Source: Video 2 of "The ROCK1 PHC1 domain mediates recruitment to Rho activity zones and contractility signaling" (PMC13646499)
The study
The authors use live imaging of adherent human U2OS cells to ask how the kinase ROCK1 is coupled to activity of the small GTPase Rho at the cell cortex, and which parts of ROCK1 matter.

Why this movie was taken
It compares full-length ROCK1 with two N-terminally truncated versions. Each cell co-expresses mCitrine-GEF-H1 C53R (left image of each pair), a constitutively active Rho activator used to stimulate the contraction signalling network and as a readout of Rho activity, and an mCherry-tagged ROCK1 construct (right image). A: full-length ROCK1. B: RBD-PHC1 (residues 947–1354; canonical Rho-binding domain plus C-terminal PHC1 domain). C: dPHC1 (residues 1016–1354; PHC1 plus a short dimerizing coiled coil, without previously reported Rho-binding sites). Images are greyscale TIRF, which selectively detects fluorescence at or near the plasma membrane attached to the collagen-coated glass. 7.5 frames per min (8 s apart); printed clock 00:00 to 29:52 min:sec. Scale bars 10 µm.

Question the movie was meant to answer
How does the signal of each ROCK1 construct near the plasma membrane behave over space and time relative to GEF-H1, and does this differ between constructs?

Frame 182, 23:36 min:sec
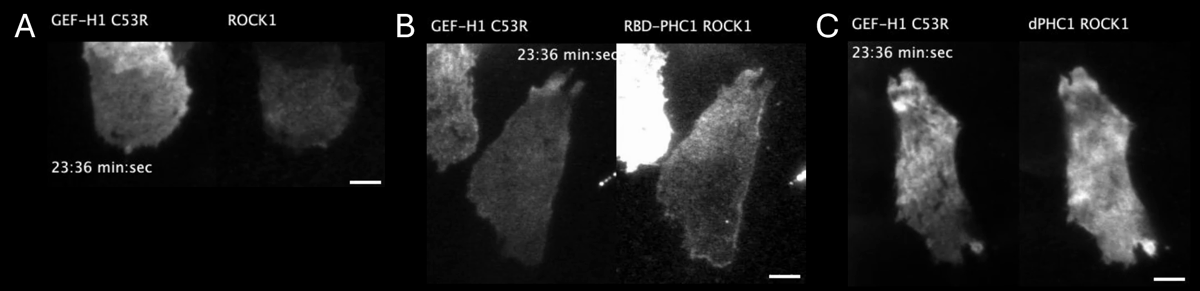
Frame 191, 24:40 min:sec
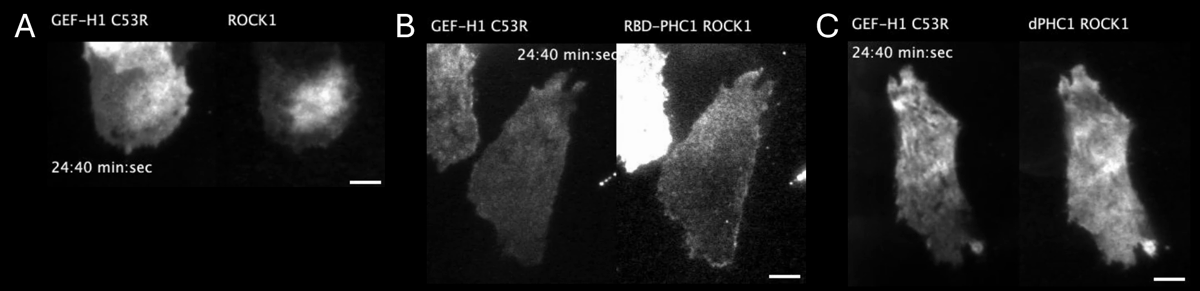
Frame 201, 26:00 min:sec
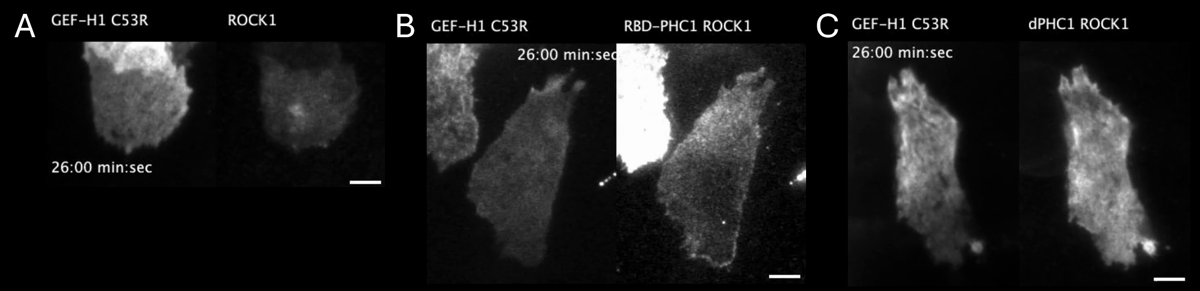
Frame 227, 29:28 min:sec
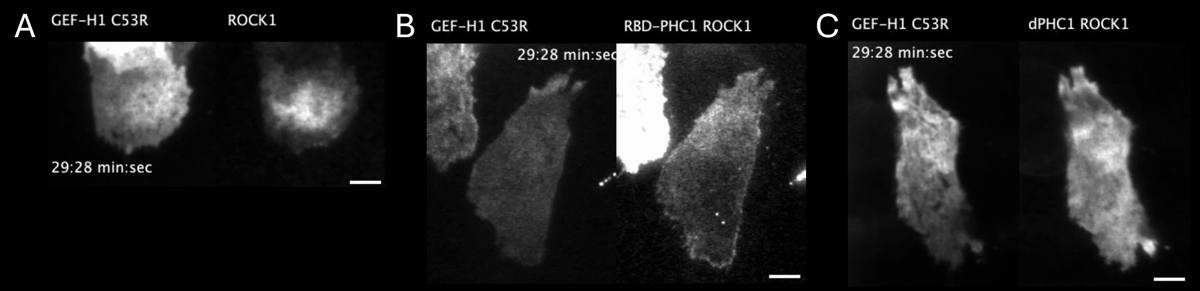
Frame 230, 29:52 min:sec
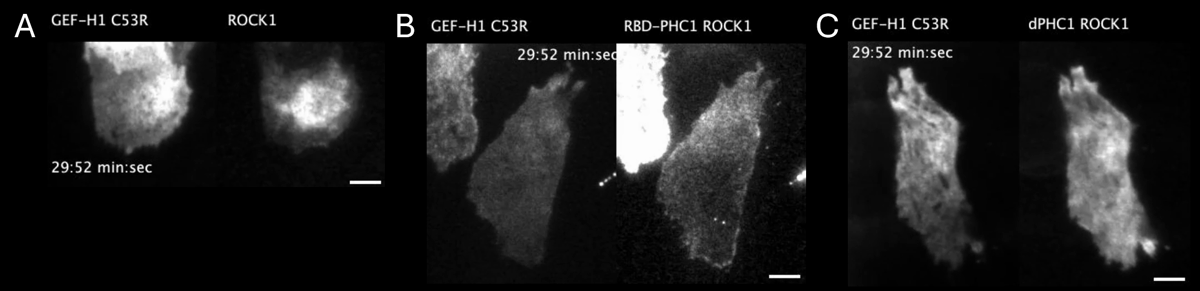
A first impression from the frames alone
The cortex that one wave failed to invade starts the next wave, and propagation reverses. Earlier waves often start between centre and right flank (about 06:40, 15:44, 18:56, 24:08), and several waves end as a shrinking patch at the left flank (08:16, 17:44, 21:12). The 24:08 wave dies near the centre (26:00) without clearly igniting the left flank. That skipped flank then lights up at 27:12–28:00 and launches a wave running the opposite way (28:56–29:52). Inference: local refractory history, rather than a fixed pacemaker, can choose the next origin and direction, because a region that did not fire had longer to recover. One reversal is only suggestive.

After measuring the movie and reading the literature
Rho wave reverses, but rest does not explain it
In one human cell the last of eight Rho/ROCK1 waves starts at the opposite side and runs the other way, but an earlier wave did the same after its predecessor had lit that side, and in 42 wave-to-wave transitions in six cells waves did not preferentially start in the membrane that had rested longest.

Two tests that would decide cause, local triggering of one flank and a longer recording of this cell, cannot be run here. The tests that could be run came out against the proposed rule.

ROCK1 reaches the membrane in broad waves that follow Rho activity. Eight occur in 30 minutes in this cell, and seven starts are visible. Five begin on the right and run left; two, the second and the last, begin on the left and run right. The reversal in frames 190-230 is therefore real, in both channels at its start, but it is one of two.

That the flank had been skipped is only partly true. During the 24:08 wave its lower half rose 0.53-fold against 1.31 to 1.80 in the six earlier waves; after subtracting the rise of non-firing rim, 0.15 against 0.57 to 1.47. Its upper half, where the last wave starts, rose as much as in any earlier wave, although glow may contribute. The flank also lit by itself at frames 177-183, just before the 24:08 wave, clearly in ROCK1 and only weakly in GEF-H1. Whether that made it refractory is untested: flickers of similar size at frames 23 and 85 were not followed by failed invasion.

The earlier reversal is a counterexample. The first wave's last bright patch was in the left flank, yet the second wave began left and centre-left. Across 42 transitions in six cells of Videos 1, 2 and 6, ignition sites had above-average rest in 23, with mean percentile 0.50. A simulated rest rule scores 0.97 and random origins 0.46 to 0.56. Nor was the previous wave weaker at the next origin (below 0.7 in 3 of 42). In favour of the rule, five of seven ignition sites in the source cell had above-average rest; a preferred right-hand origin explains four of these equally, so a contribution in this cell remains possible.

The likeliest reading, inferred rather than shown, is that regions of an excitable cortex compete and the first to reach threshold leads. Input from the cropped upper cell cannot be excluded.

The nearest opened paper, from the same group, already reports waves in this network that annihilate, merge and change direction (PMC7710677). What is left as new is a negative count. The source passages I read do not discuss wave origins. Fig 2, which shows this cell, was not available; the two supplements add nothing on it. The finding is ordinary.

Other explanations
1. Local rest time chooses the next origin (first reader). For: P4-P7 origins lie in earlier-recovered cortex (0.72-0.90) and P8 scores 0.61; with an alternative map P4-P7 score as long rested (0.15-0.19, 0 = longest) but P8 is neutral (0.50) and P2 goes against (0.69); a threshold including flickers gives 0.59-0.70 for P4-P7, 0.49 for P8, 0.19 for P2. Against: P4-P7 are equally explained by a preferred right side; P2 ignites in recently fired cortex (0.16); 23 of 42 transitions above 0.5; a simulated rest rule scores 0.97 and random origins 0.46-0.56 (idealised waves). Previous-wave amplitude at the next origin is not reduced (median 1.07; below 0.7 in 3 of 42). About 10% as a general rule, about 30% as a contributor to P8.
2. Preferred right-hand origin with occasional other starts. For: 5 of 7 starts. Against as a strict pacemaker: P2 and P8. About 40% as a partial description; compatible with the best explanation.
3. Trigger from the cropped upper cell, or a mechanical input at the flank. For: the flank signal starts high and moves down. Against: no band seen crossing the upper border. About 20%, cannot be excluded.
4. Scatter, focus or display artefact. For: rim brightens during large waves. Against for P8: ROCK1 rim flat at 211-218 and GEF-H1 agrees. Below 3% for P8; a partial cause of the P7 flank values.

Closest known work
Nearest: PMC7710677 (Kamps 2020; passages opened). Same group and GEF-H1/Rho/myosin network: recurring propagating waves, and wave structures that annihilate, merge and change shape and propagation direction, with matching simulations and myosin as slow local inhibitor. Left as new here: only a count, in six cells, that ignition does not favour long-rested cortex (a negative result).
PMC8484676 (passages opened): starfish Rho waves, refractory regions behind fronts, neighbouring domains in often opposite directions; different cell and inhibitor. PMC9206115 (passages opened): Rho waves, refractory trailing edge, spiral turbulence. PMC2851664 (passages opened): Dictyostelium actin waves that change direction; other mechanism. PMC11966648 (passages opened): Rho-GEF-H1-myosin model with travelling fronts. PMC5716289 and PMC4849138 (ids from memory) could not be opened.

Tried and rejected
Longest-rest origin: not supported (23 of 42, mean 0.50, p 0.87). Skipped-zone origin: not supported (ratio below 0.7 in 3 of 42; median 1.07, p 0.047 in the opposite direction). Refractory flank before P7: 1 of 3 flickers. Connected-component segmentation merged adjacent waves in V1A and V1C, so peak-windowed maps were used; its source-cell scores are reported under rivals. V8 not quantified (116 frames, bleaching). Not done: exact scatter subtraction, a location-matched null for rest, optogenetic triggering. Transitions within a cell are not independent, and V6A was split into two regions, so p-values are indicative. 'Not supported' means no general bias detected; a weak effect is not excluded.

